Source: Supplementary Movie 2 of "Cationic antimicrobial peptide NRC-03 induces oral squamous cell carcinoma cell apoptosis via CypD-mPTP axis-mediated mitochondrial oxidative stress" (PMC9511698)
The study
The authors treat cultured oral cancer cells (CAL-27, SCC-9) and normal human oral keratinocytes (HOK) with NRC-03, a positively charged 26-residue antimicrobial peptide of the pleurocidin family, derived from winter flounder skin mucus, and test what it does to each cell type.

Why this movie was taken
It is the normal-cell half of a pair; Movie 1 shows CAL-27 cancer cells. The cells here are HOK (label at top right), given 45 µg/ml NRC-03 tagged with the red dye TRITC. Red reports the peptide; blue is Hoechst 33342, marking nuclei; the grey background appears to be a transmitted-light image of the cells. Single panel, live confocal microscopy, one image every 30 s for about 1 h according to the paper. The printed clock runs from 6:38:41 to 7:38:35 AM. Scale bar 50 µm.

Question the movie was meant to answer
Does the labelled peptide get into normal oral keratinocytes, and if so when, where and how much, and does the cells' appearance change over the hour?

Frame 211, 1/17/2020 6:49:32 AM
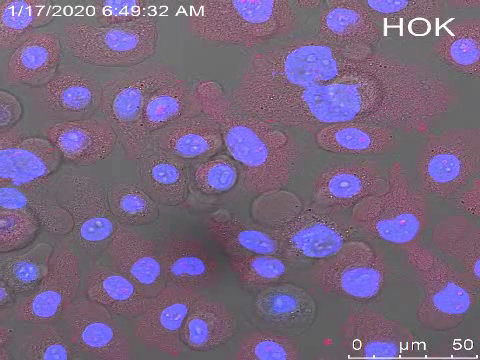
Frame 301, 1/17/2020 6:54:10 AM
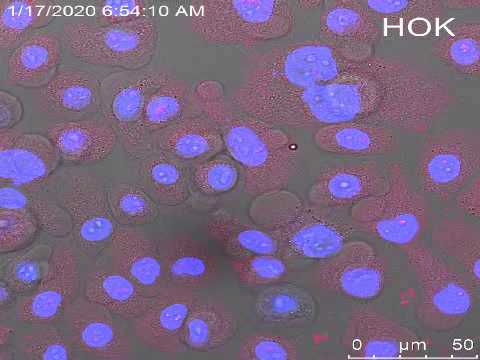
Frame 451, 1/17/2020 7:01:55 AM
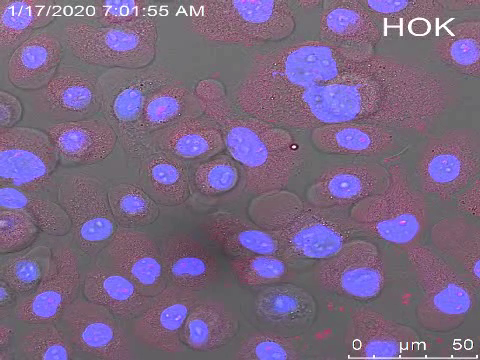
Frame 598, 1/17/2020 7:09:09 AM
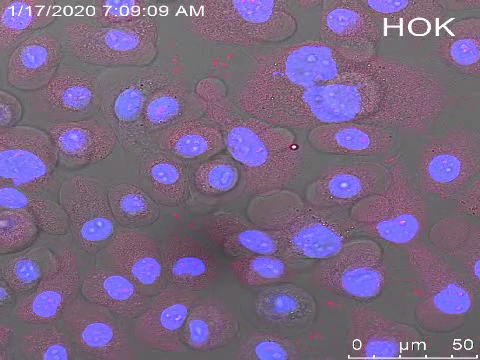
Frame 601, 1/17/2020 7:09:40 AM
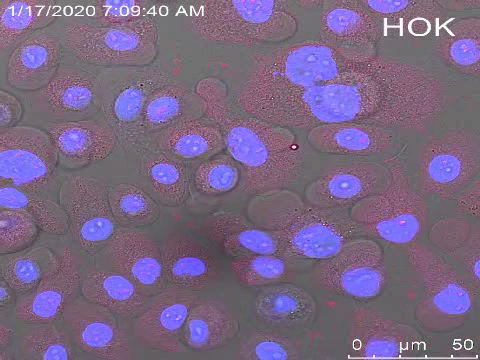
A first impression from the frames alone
Cells that balloon appear to lose peptide signal; spread cells with processes keep it. Seen: the cell with the large nucleolus-like body is strongly labelled early, gains a wide smooth margin and ends pale. The kidney-shaped cell and its elongated neighbour balloon less and stay among the best labelled. Inference: swelling and TRITC loss may be linked cell by cell, either by dilution (integrated signal conserved) or by leakage through the same damaged membrane (integrated signal lost). The notes report uneven loss and swelling separately but not this pairing. Thickness and focus could produce the same pattern.

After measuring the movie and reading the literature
Peptide loss follows early filling better than ballooning
In one movie of normal mouth cells given a red-tagged antimicrobial peptide, cells lost very different shares of it over an hour; the four that ballooned most all lost much, but overall early, bright filling tracked the loss better than ballooning did.

First, what could not be tested. There are no z-stacks, impermeant dye, bleaching control or second HOK field, so the cause of peptide loss is not established.

The first reader saw some normal oral keratinocytes balloon and turn pale while spread cells stayed red. For the four named cells that could be measured, this holds. The nucleolus-body and oval cells keep 40% and 50% of perinuclear red from frame 211; the kidney-shaped and elongated cells keep 71% and 77% and enlarge less. Drift and defocus do not explain it.

As a graded rule it was not shown. In 20 outlined cells, area gain did not significantly predict mean or integrated retention (rho -0.34, p 0.14; -0.04, p 0.87), and the intervals are wide. One cell at the left edge balloons and loses almost nothing; another grows 7% and loses two thirds. Yet a result in the reader's favour remains: all four cells that grew at least 25% fell below 0.6 retention, against 3 of 16 others. That cut was chosen afterwards, and all four were also brightly loaded.

Loading is the better predictor. Of 39 cells, 11 of 19 that were bright at 3-6 min ended below 0.6 of their peak, against 3 of 20 others; early level also predicts the fall from 20-24 min onward, with no shared time points (rho -0.62). Eight of those 19 are exceptions. Early level does not predict the end level (rho -0.03), so bright cells fall to the common level.

Area dilution alone is too small: it predicts 74-93% mean retention in the five strongest outlined losers, and 31-37% was seen. A two- to three-fold height gain could rescue it. Bleaching with unequal refilling remains a serious rival. Only one ring in 39 dropped and clearly recovered. Thirty labelled CAL-27 cells bleb yet keep a median 97%, but they differ in type, loading and perhaps gain.

I favour, at 45%, cell-specific leakage after heavy loading, with ballooning partly linked to it. That is inferred. Fig. 1 shows most HOK viable, so any damage need not be lethal.

Fig. 4b already plots the average rise and fall, and Fig. 4a brightfield shows unremarked HOK balloons. Permeability coupled to swelling in single cells is known from pyroptosis. What is left is the uneven, loading-linked loss hidden in that average, in one movie.

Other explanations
1. Bleaching plus unequal continuing uptake (early loaders stop and bleach, late loaders refill): explains the loading link, the convergence to one end level (rho -0.03) and the slow median fall (log rate -0.009/min). Against: similar high peaks end differently (x444,y168 keeps 0.70, x34,y57 0.34), one drop-and-recover cell, and CAL-27 scarcely fades. 27%.
2. Dilution by swelling: for, 4 of 4 largest area gainers lose and margins are pale. Against, area alone predicts 0.74-0.93 mean retention in the five strongest outlined losers, observed 0.31-0.37, integrated 0.33-0.57. An unseen two- to three-fold height gain would rescue it. 15%.
3. Focus or thickness change: single plane; nuclear outlines and transmitted texture are stable. 8%.
4. Dye quenching, peptide breakdown: untestable here. 5%.
Statistical rivals: regression to the mean inflates the frame-211 correlations (-0.79 to -0.85); outlines were hand-drawn and not blind; balloons formed before frame 211 are left out, including those of the kidney-shaped and elongated cells.

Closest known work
Nearest for mechanism, PMC5682879 (opened by passages): single pyroptotic macrophages, pore permeability with swelling as rounded extrusions, separable from lysis; same coupling, different trigger and not the pore-forming agent's own loss. Nearest for data, PMC9511698 (source, opened by passages and figures): same movie and mean decline. PMC3262215 (opened by passages): same peptide; damaged breast cancer cells not fibroblasts, killed normal mammary epithelial cells; fixed-cell binding. PMC6586354 (opened by passages): pore-forming toxin blebs in corneal epithelial cells, calcein-based viability; no labelled-toxin loss in those passages. PMC10657445 (opened by passages): swelling activates NINJ1 permeabilization. PMC7794472 (opened, nothing relevant in the words searched). PMC6294780 (search opening only): single-cell pyroptosis dynamics. Left as new: only the uneven, loading-linked loss among HOK cells in this one movie. Eight searches found no paper on swelling against loss of a labelled antimicrobial peptide in normal cells; that is a limited search.

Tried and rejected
Area gain as a graded predictor: not significant for mean, integrated or ring retention, nor after partialling out frame-211 signal (-0.31, +0.19, -0.07) or in 16 well-labelled cells; not rejected at the extreme, 4 of 4. Area-only dilution: fails in the five strongest losers. Neighbour clustering: rho 0.02, p 0.90; weak x and y trends, p 0.06 and 0.08. Nuclear swelling as a general cause: area changes from -10% to +18% without tracking loss. Drift and defocus: rejected. Recovery as a general sign of re-entry: 1 of 39 rings, 1 nucleus elsewhere with a slight rise.

